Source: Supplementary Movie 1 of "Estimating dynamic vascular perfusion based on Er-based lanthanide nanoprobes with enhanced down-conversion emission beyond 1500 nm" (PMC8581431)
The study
The authors make Er-based nanoparticles (Er-DCNPs) that are excited at 808 nm and emit near 1530 nm (NIR-IIb window), and test them in mice for following vessels and blood flow, including in models of peripheral artery disease.

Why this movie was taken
It is part of the tests in normal animals, before the disease models. One healthy mouse with its hair removed (strain not stated for this movie) is injected with the probe through the tail vein and filmed whole from the back. There is one panel, 640 x 512 pixels, from an InGaAs camera behind a 1500 nm long-pass filter. The only signal is probe fluorescence; there is no genetic label. The colour scale is not explained; it appears to run from pale (low) through dark blue to orange (high). Specks that stay fixed in the field are probably camera noise. Exposure is 100 ms per image; frame interval and scale are not given, and no clock is printed.

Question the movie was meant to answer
Where and when does probe signal appear across the body after injection, and how does it change over time in different regions, including the brain vessels and the tail?

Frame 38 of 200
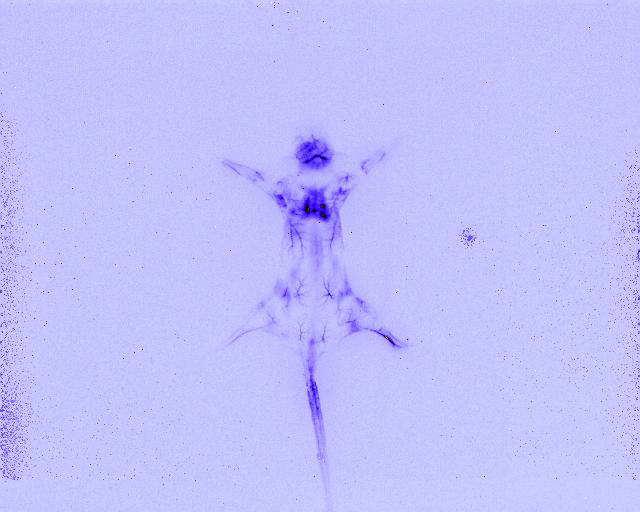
The mouse's circulation is a closed loop, here traced by nanoparticles suspended in the plasma, and the frames up to this one show the probe's first trip round it. Probe advances up the tail from about frame 11, reaches the tail base by 16, and at 21 fills two patches either side of the spine behind the shoulders. These are probably the lungs on first pass, because the trunk and head are otherwise still empty. One hind leg fills next, from thigh to foot (23 to 25), before head (26 to 27), forelimbs (about 30) and the other hind leg (30 onward). The two legs should receive arterial blood almost together, so some of that early probe may have backed up from the tail into leg veins; an arterial difference is possible too.

By now the systemic wave has reached all regions. The skin trees of flanks and lower back are sharp and probably still mostly arterial. The strongest bed is a lobed area between the shoulders, in front of the lung patches. That suits interscapular brown fat, whose dense capillaries other nanoparticles have also outlined (PMC5357894). A band at the back of the skull fits the transverse sinuses, so labelled blood has crossed the brain. A tiny bead at the end of a tail streak, visible since about frame 30, may mark the injection puncture. Deep organs are under-represented because tissue attenuates their emission.

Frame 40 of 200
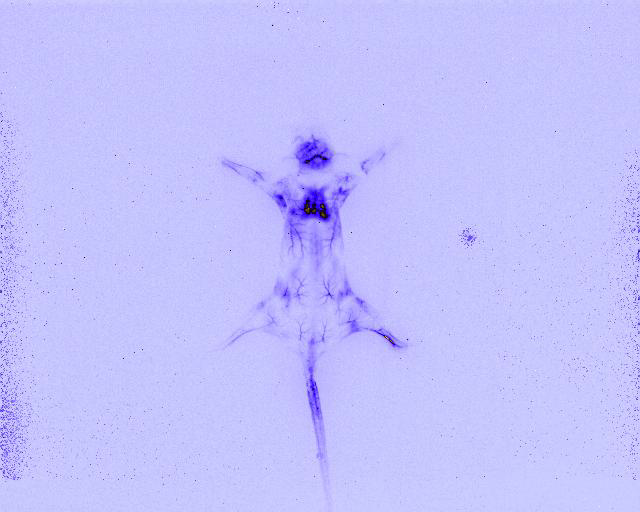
Probe is still building up between the shoulders while plasma carrying it keeps arriving. The patches on either side of the midline, and a smaller one between them, strengthen and enlarge at each step, with no dip. This bed lies in front of the two areas that filled on the first pass and does not overlap them, so lung is an unlikely source. A superficial, capillary-rich bed such as interscapular brown fat, with its draining veins, is more plausible. Continued inflow from the tail and recirculation could both keep raising plasma probe.

The rise is not confined to that bed. The transverse sinus band and the bright hind foot gain, which fits labelled blood collecting in veins, and the trunk between its visible vessels gains a little, as expected when skin and muscle capillaries fill. The skin trees of the flanks and lower back are still sharp, so there is no sign of leakage, and the tail holds level.

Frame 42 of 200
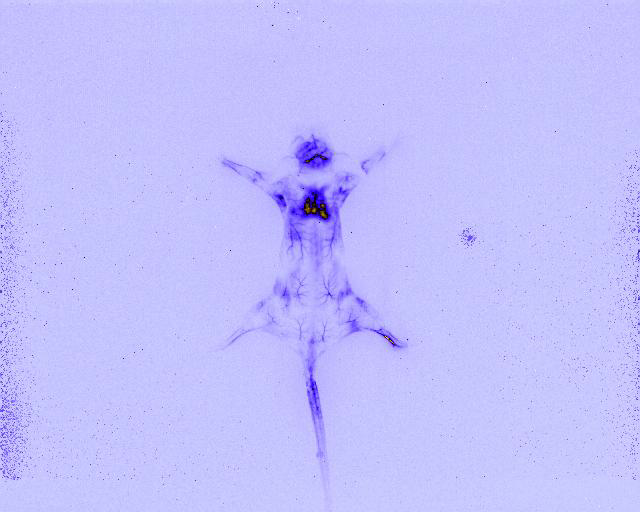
Probe keeps accumulating between the shoulders, while the head's venous drainage is now clearly joining the rise. The two patches flanking the midline enlarge again, and the small one between them lengthens toward the neck until the three nearly merge. Paired lobes with a midline channel suit interscapular brown fat, which is known to drain through the midline Sulzer's vein toward the heart (PMC7064829). Part of the spread may be neighbouring tissue crossing a step in the colour scale.

The transverse sinus band enters the upper range along more of its length, while the rest of the head changes little. That supports probe-rich blood converging from many brain capillaries into the sinuses. The trunk gains a little diffuse signal between its vessels, probably from filling capillaries, so the skin trees, though still sharp, start to stand out slightly less. The tail holds nearly steady, with no visible emptying.

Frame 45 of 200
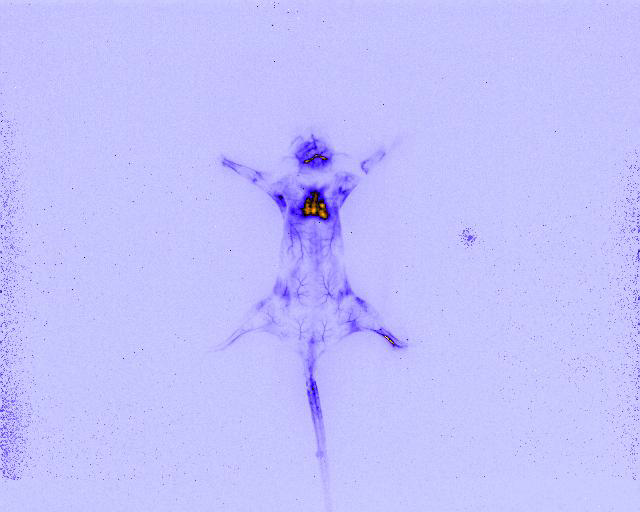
The bed between the shoulders is still taking in probe faster than it loses it, with no plateau yet. The patches beside the midline have joined the central one into a single three-pronged area, brightest at its tail-side end, and the middle prong reaches further toward the neck. The lobes fill in step with that midline channel, which suits a dense capillary bed emptying into a shared vein, as known for interscapular brown fat. Its rich capillary supply would hold much labelled plasma close to the surface. The bed stays clear of the lung areas seen on the first pass.

The transverse sinuses gain again, so labelled blood is still draining from the brain, while the diffuse signal of the front of the head has stopped rising. The trunk between its vessels continues to gain slowly, as capillary filling would produce. Against that rise the skin trees fade a little but remain traceable, with no sign of leakage along them. At the tail the small bead has enlarged, which suits a slow ooze of labelled blood from the puncture.

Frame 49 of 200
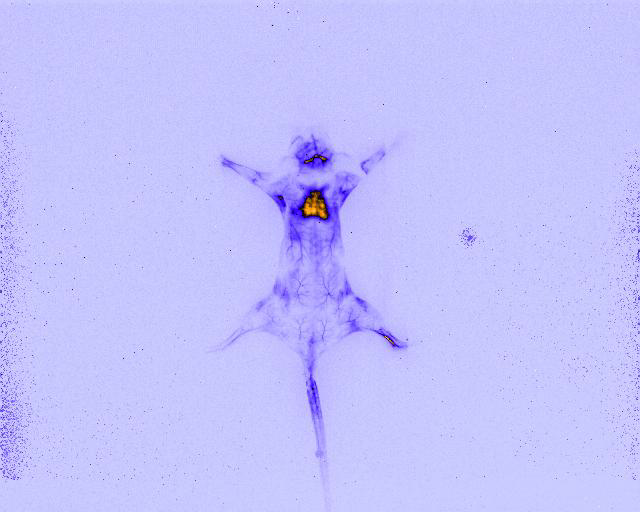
The bed between the shoulders is still gaining probe, and labelled plasma now seems to fill the tissue between its main channels. The gaps between the three prongs close, leaving an almost continuous wedge that narrows toward the neck. That would fit capillaries filling between larger vessels, probably in interscapular brown fat. The gain is largest in the last step, when signal over one lung also jumps and its tail-side margin sharpens; a breath probably shifted the chest and contributed.

The head is passing from arterial and capillary filling to venous drainage: diffuse signal over the front of the brain falls while the transverse sinuses stay at their strongest. A small vessel-like spot at one armpit strengthens into the upper range, perhaps an axillary vein collecting blood from the forelimb and chest wall. The bright hind foot gains slightly and the tail stays level.

Across the trunk the skin trees lose contrast as the tissue around them brightens. Capillaries filling while the arterial peak passes would do this, and it needs no leakage.

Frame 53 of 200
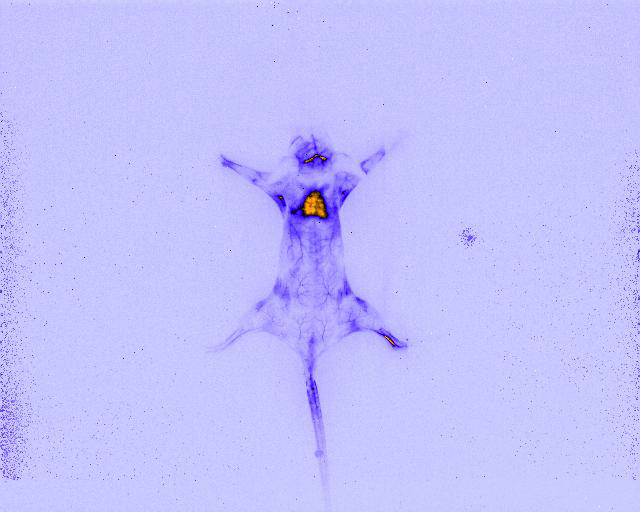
The bed between the shoulders has reached its plateau. Its average signal rises by only about 2% on the display scale, all of it by frame 52, and its outline has stopped expanding, so labelled plasma is entering and leaving it at similar rates. The top of the colour scale does not hide a further rise, since the hind-foot vessel reads higher than any part of the bed. Last weaker gaps still fill at the neck end. A short spur darkens and lengthens from the tail-side corner toward the armpit. It could be a thoracodorsal vessel, which is known to supply and drain interscapular fat from the side, though flow direction cannot be read here.

The transverse sinuses also stop rising, while diffuse signal over the front of the brain keeps falling, so the brain's first wave has largely moved into its veins. The axillary spot and the bright hind-foot vessel hold or gain slightly. The trunk between vessels still brightens and the skin trees fade further against it, consistent with capillary filling. The bead on the tail keeps enlarging slowly.

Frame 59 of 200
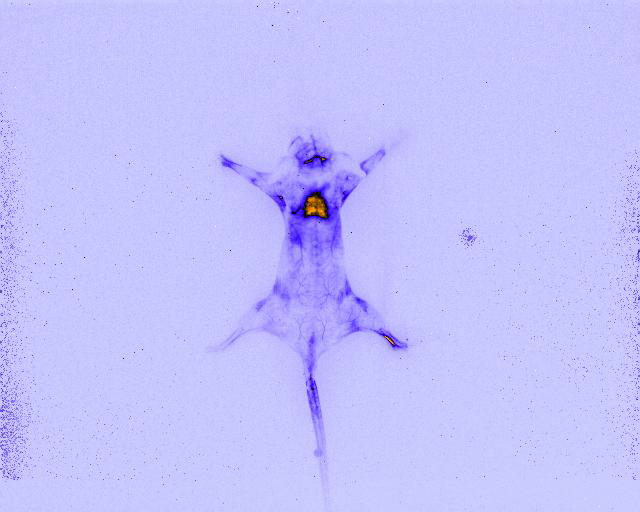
The bed between the shoulders has begun to lose probe. Its average signal falls by about 7% on the display scale and its strong area shrinks by nearly a tenth, starting soon after frame 53. The transverse sinuses and the axillary vessel weaken over the same interval. Beds this far apart declining together point to plasma concentration falling after its first peak, as labelled blood mixes into the whole blood volume. The neck end of the bed retreats most abruptly at the last step, so movement adds to a real decline.

At that step a diffuse patch appears behind the shoulder, with a weaker one opposite. They sit where the lungs filled on the first pass, and the head shifts slightly at the same time. A breath moving blood-rich lung is therefore the likely cause, and leakage would not appear on both sides in one step.

The lower-back skin trees continue to fade while the tissue between them brightens, so the arterial phase is giving way to general capillary filling. The bright hind foot still gains slightly, and the tail holds nearly level.

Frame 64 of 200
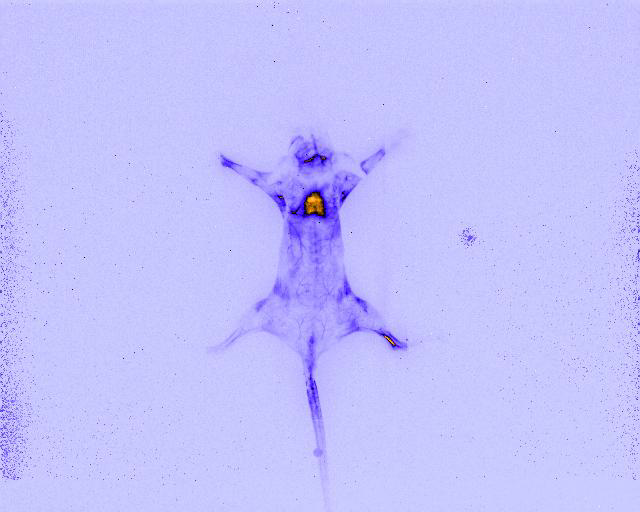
Probe concentration is still easing from its first peak. The bed between the shoulders loses about a sixth of its strong area, mainly from the tail-side part, so the neck-side half is now brightest, whereas the tail-side end led earlier. The tail-side capillaries may be washing out first while blood collects in a vein near the neck, but the recovery from the last breath also restores some signal at the neck end. The transverse sinuses fall slightly.

The patch over the lung fades step by step back to its earlier level by the end. Leaked nanoparticles could not return to blood that quickly, so this supports a breath. The axillary vessel recovers only in part, which suits a mixture of movement and washout.

The lower-back skin trees are now at their faintest, almost lost in evenly filled tissue. Labelled plasma probably fills arteries, capillaries and small veins of the skin about equally, leaving little contrast. The bright hind foot gains while the other beds fall, so blood there drains slowly. The tail stays level.

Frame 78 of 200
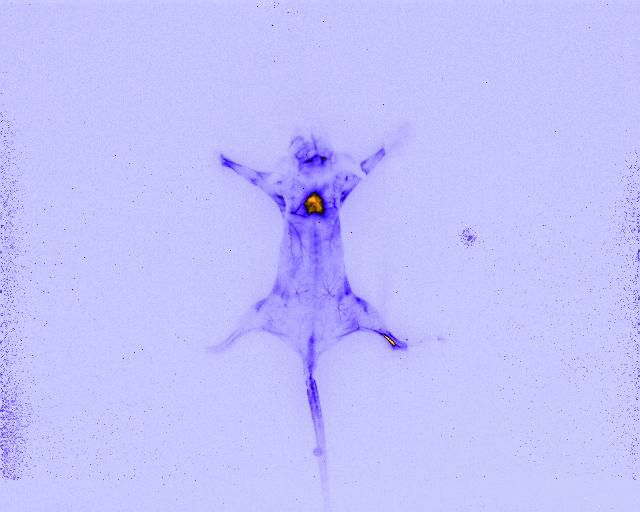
The first-pass peak continues to fade as labelled blood mixes into the whole blood volume. The bed between the shoulders loses about another fifth of its strong area and contracts at its tail-side corners. The transverse sinuses lose roughly half of their upper-range signal in small steps, and the axillary vessel and the spur beside the bed weaken. Early uptake by liver and spleen macrophages could add to this, but no such organ stands out.

The bright hind foot keeps its signal, which argues against a drop in illumination and suits slow or pooled blood there. Beyond a sharp edge at its end, faint signal has begun to appear in what is probably the toes, as if something across the foot hides or slows the supply.

The patch over the lung flashes up once and fades within a few steps, as a breath would make it. The lower-back skin trees are almost lost for most of the interval, then begin to re-emerge near the hips by the end. Labelled blood may be reaching the skin's collecting veins. The bead beside the tail is slowly growing, consistent with oozing from the puncture.

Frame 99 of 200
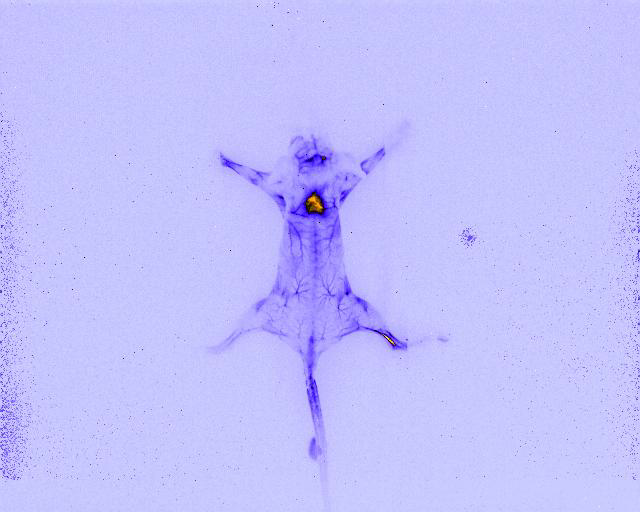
The skin of the lower back is moving into its venous phase. The branching trees beside the hips darken step by step and show finer branches, while the tissue between them holds about level. These vessels run close beside the sharp ones of the first wave but do not follow them exactly, as veins accompanying arteries would. Late filling of slow skin veins is the likeliest cause; dilation under anaesthesia or laser warming could help. Their crisp edges argue against leakage.

In the bright hind leg, signal now strengthens up the vessel from foot toward thigh, which fits slow venous return. The bed between the shoulders loses only a few percent and the transverse sinuses are nearly steady, so mixing of probe through the blood is close to complete. The lung patches flash and fade three times, at 79, 88 and 96, a regular rhythm that identifies them as breathing.

The bead on the tail, which has enlarged steadily, abruptly spills at the last step into a larger patch beside the tail. A drop of labelled blood growing at the puncture and then touching the surface below would do this, though the puncture itself is not resolved.

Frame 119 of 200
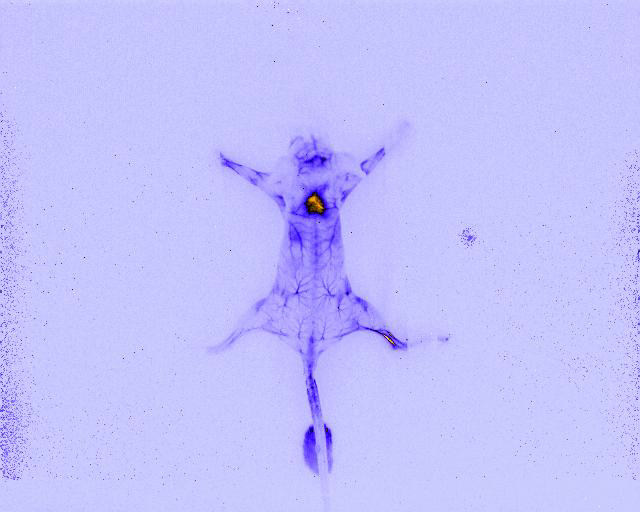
Labelled blood is escaping at the tail and spreading over the surface beneath it. The spilled drop becomes a broad oval on both sides within a step or two, and the tail crosses it as a pale strip, so the fluid lies under the tail and not within it. Spread then slows but does not stop: the pool gains about another eighth in area between frames 110 and 119, and its body-side edge strengthens throughout. A continuing seep wicking into the support, not yet closed by a clot, fits this.

In the circulation, probe has nearly stopped falling. The bed between the shoulders and the transverse sinuses are level apart from a brief dip of the sinuses at the last frame, when a breath also shifts the head. The lower-back skin trees still gain slowly, so their veins are still filling, and the vessel up the bright hind leg stays strong.

The patch over the lung appears at 104, 112 and 119 and fades between. It does not build up, so breathing explains it and organ uptake does not.

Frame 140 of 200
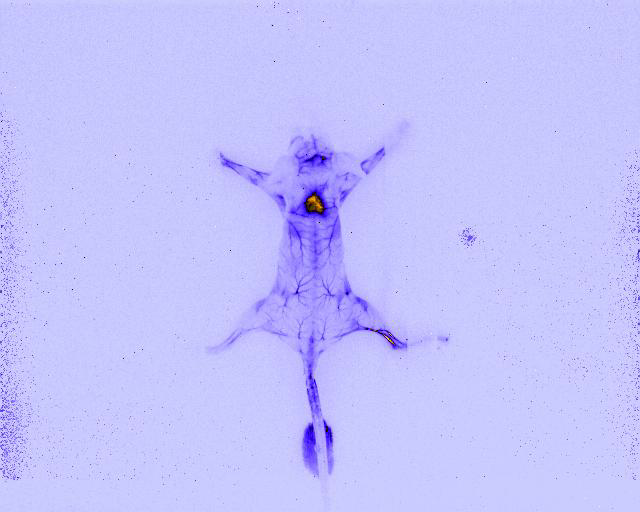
The circulating probe level is steady, so the blood pool is probably well mixed and any clearance is slow compared with this interval. The bed between the shoulders holds its outline, and the transverse sinuses recover at once from the breath-related dip and keep a small upper-range spot. The lower-back skin trees reach their clearest, with fine branches and no visible leakage, so their veins appear fully filled.

The patches over the lungs return at 129 and 138 and fade each time, as breaths do.

In the bright hind leg, upper-range signal reaches farther up along the same vessels. Labelled blood may be collecting in dilated or slowly draining veins there, although flow direction cannot be read from this alone. The pool beneath the tail is still fed: it widens by about a sixth and darkens, especially along its body-side edge, so the puncture has not sealed.

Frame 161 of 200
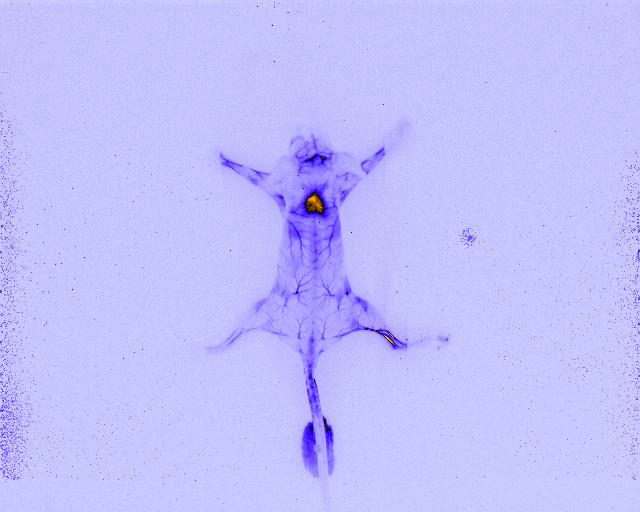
Labelled blood is close to a steady distribution, so the plasma probe pool is probably well mixed and clearance is too slow to show over this interval. The lower-back skin trees keep the same branches, though their contrast eases slightly, and there is no visible leakage. The transverse sinuses regain some upper-range signal along their length and the bed between the shoulders is level or slightly stronger, a small change in regional blood volume at most. The upper flanks blur and the lung patches flash at 149 and 159, and the last frames catch the second breath fading.

In the bright hind leg, the strong signal along the vessels toward the thigh persists and its total extent increases modestly. Slowly draining or dilated veins remain the simplest reading.

The pool beneath the tail continues to enlarge, by about another sixth, and both its broad part and its body-side edge strengthen. Labelled blood is therefore still seeping out, and this small loss would itself remove probe from the circulation.

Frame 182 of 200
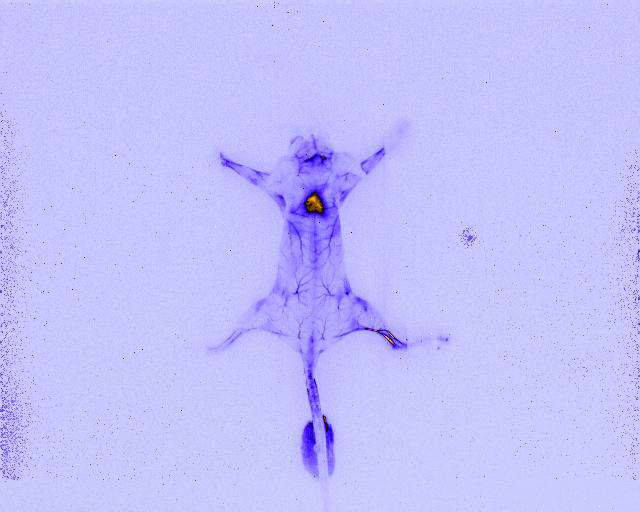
The main circulation stays near a steady distribution, with the plasma probe pool still well mixed and no rapid clearance visible. The bed between the shoulders holds level, the transverse sinuses ease only slightly, and the lower-back skin trees keep their fine, crisp branches, so their vessels still retain the particles. The lung patches flash once, near 171, and the upper flanks are sharp again by the end. Breaths now come further apart than before, perhaps as anaesthesia deepens, although the frame interval is unknown.

The bright hind leg is the exception. Upper-range signal along its parallel vessels toward the thigh persists and grows slightly, so local blood volume may be slowly rising in dilated or poorly draining veins, although these vessels sit near a step in the colour scale.

The pool beneath the tail widens more slowly, by a few percent, but its body-side edge keeps strengthening into the upper range. A weakening seep would do this, and particles concentrating as spilled fluid dries could add to it. The tail beyond stays pale, perhaps because it lies past the puncture and is poorly filled.

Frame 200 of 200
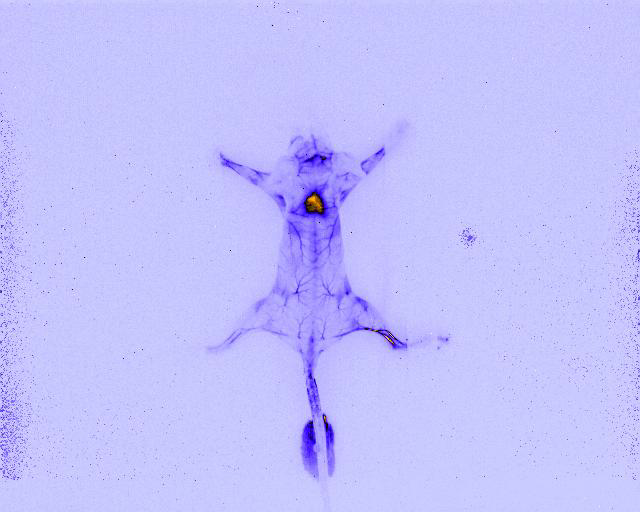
The circulation has settled, with labelled plasma spread through the vessels at a nearly constant level and no clearance visible by the end of the movie. The transverse sinuses and the bed between the shoulders hold level, and the lower-back skin trees keep their fine branches and crisp edges, so the particles still appear to be inside vessels. The lungs flash once more near 186 and fade over the next few frames, again a breath.

The bright hind leg keeps its strong parallel vessels out toward the thigh with little further change, so stable, slow venous drainage fits.

The pool beneath the tail scarcely widens now, but its strong body-side edge still intensifies, so the leak is nearly but not certainly sealed. No liver- or spleen-like mass has appeared, but a view from the back under-represents deep organs, so early macrophage uptake cannot be excluded. The bed between the shoulders has stayed in front of the lungs throughout, which leaves interscapular brown fat as its likeliest identity, though only dissection would prove it.

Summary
Nanoparticles carried in plasma trace the mouse's closed circulation. Probe moves up the tail from about frame 11, fills the lungs at 21, then one hind leg (23–25), the head (26–27), the forelimbs and the other hind leg (about 30). By 38 sharp skin arteries and the brain's transverse sinuses are labelled. Between 38 and 59, diffuse brain signal falls while the sinuses rise to a peak near 50, as blood passes from capillaries to veins.

The bed between the shoulders fills to a plateau at 50–53 and then declines together with the sinuses and an axillary vessel, as expected when the first wave mixes into the blood. Lower-back skin trees are sharp near 38–40, almost lost at 58–72, and clearest near 135–145. The late vessels run beside the early ones, which suggests arteries first, then capillaries, then veins. A bead on the tail, present from about 30, grows and spills at 99. The pool beneath the tail keeps enlarging at a slowing rate. From about 100 to 200 most of the circulation is nearly steady.

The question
The movie answers the order well: tail, lungs, one hind leg, head, the bed between the shoulders and forelimbs, then the other hind leg. Brain tissue signal gives way to the sinuses, which peak near 50 and fade to a lower steady level by about 80. The tail carries injected probe from the start and changes little; its later signal is confused by the spill (99–200). Patches that flash behind the shoulders every 6 to 15 frames coincide with the first-pass lungs and are breaths, not leakage or organ uptake. With no frame interval, order is available but not seconds. The unexplained scale and weak view of deep organs prevent measurement of clearance.

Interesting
1. The bed between the shoulders does not overlap the first-pass lungs and fills after them. Interscapular brown fat with its draining vein is likely; in other work, nanotubes also outline its capillaries (PMC5357894). My confidence is moderate. Dissection would locate it; cooling or a β3-agonist should raise its blood flow.

2. One hind leg fills just after the lungs, several frames before the other, and later retains much more probe, with strong signal spreading up toward the thigh from about 80. Probe backing up from the tail into leg veins, unequal arterial flow and a strap slowing return are all possible. Confidence is low. Injecting through another vein, or freeing and swapping the limbs, with Doppler, would separate them.

3. The bead and pool suggest that the tail puncture bled from about frame 30 onward and was still seeping late. Confidence is fairly high for a leak, lower for its exact site. Escape lowers the circulating dose and could mimic clearance. Wiping the surface and measuring erbium in blood and spilled fluid would test this.

